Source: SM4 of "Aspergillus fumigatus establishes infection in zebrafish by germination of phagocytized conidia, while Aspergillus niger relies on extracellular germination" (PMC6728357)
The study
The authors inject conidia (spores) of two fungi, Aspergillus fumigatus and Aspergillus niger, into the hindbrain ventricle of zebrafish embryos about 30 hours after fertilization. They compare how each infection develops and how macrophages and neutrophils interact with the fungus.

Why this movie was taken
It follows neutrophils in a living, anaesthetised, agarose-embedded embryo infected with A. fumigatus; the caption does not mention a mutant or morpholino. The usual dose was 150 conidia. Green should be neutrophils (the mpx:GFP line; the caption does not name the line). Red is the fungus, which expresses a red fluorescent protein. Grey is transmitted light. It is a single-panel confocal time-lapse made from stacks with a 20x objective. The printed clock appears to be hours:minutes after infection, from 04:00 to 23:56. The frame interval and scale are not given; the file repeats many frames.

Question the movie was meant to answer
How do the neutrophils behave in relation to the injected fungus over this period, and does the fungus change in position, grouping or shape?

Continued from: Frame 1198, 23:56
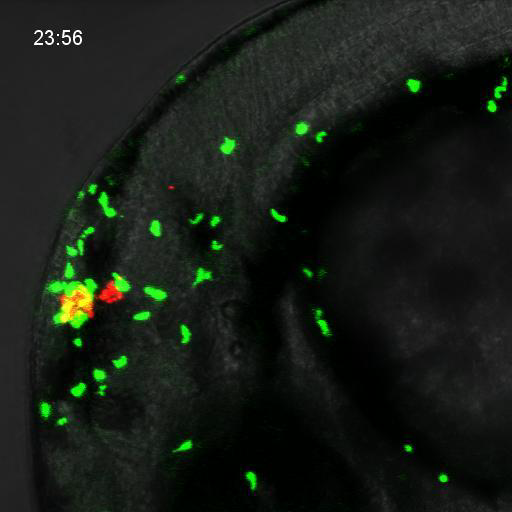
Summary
The embryo's innate defence meets A. fumigatus spores in the hindbrain with phagocytes alone, and over 20 hours neutrophil engagement rises from sampling to sustained contact. From 04:00 to about 10:00, one to three mpx:GFP cells visit the fungus, most often before 05:40. Fungal specks and clumps move independently of one another, so unlabelled macrophages probably carry them. A neutrophil pool grows behind the ear, where cells can gather without committing to the fungus. One cell contacts the fungus from 10:28 to about 11:30, others touch single spots between 11:58 and 12:52, and one occupies a clump from 13:08–13:16. Between 13:44 and 14:06 the pool streams over the ear and swarms onto the fungus, then disperses from 14:08 into patrol, some of it in the trunk.

The dorsal mass joins the long-occupied clump by 19:40. Neutrophils cover its dorsal part at 20:44–20:52, partly ring the joined mass at 21:12, then hold its core from about 21:30 to 23:56. Meanwhile the dorsal, neutrophil-held part enlarges. The attracting cue is probably fungal wall, damaged host cells or neutrophil signals, but none was measured.

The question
The movie answers partly. Neutrophil behaviour is clear at the population level: few contacts at 04:00, a packed pool with one clump occupied at 13:16, a swarm at 14:00–14:06, dispersal and patrol by 15:44, partial encirclement at 21:12 and selective core contact at 23:56. Uptake is not established, because overlap in a stack can be depth alone, and killing cannot be judged.

The fungus clearly changes position and grouping: a clump joins the largest mass by 05:10, masses and specks later scatter, specks travel, and masses regroup by 19:40, with one lobe separate again at 23:24. It also changes size: the combined area rises about 1.7-fold from 20:10 to 23:30, ending near 1.5-fold, all in the main mass while the ear-side lobe stays similar. Swelling or early germination is likely, with spores entering focus as an alternative. No distinct hyphae are visible, whereas in the study's Pu.1-morphant embryo, which should lack most phagocytes, A. fumigatus clusters expand from about 14 hours and filaments show by about 17–18 hours. Phagocytes therefore probably restrain growth here, although one embryo of each cannot prove it.

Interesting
First, the swarm follows a neutrophil's rounded, stationary stay on one clump (13:16–13:52). Zebrafish wound swarms also begin around a rounded, non-motile pioneer (PMC8298094). That cell could have relayed a signal such as leukotriene B4, or the clump may simply have been nearest. Sequence: high confidence; cause: low. Blocking leukotriene synthesis, or ablating the first cell with a laser, would test this.

Second, specks travel without steady mpx:GFP partners, away from the hindbrain and back (across the ear at 16:30–16:40; trunk and back around 22:06–23:24), and the dorsal mass shifts at 19:30–19:40. Macrophages may both disperse and gather spores; in other zebrafish work they form dense clusters around A. fumigatus and inhibit germination (PMC6091969). Moderate confidence. A labelled-macrophage line, with and without macrophage depletion, would test carriage.

Third, the main mass both enlarges and holds neutrophils from about 21:30, while the ear-side lobe does neither, getting only short visits until 23:56. Growth may expose wall sugar and retain neutrophils, as germination drives their recruitment in other zebrafish work (PMC6091969); or spores in the lobe may be shielded in macrophages. Selectivity and unequal enlargement: fairly high confidence; cause: low. High-resolution imaging with macrophage, beta-glucan and viability reporters would separate these.

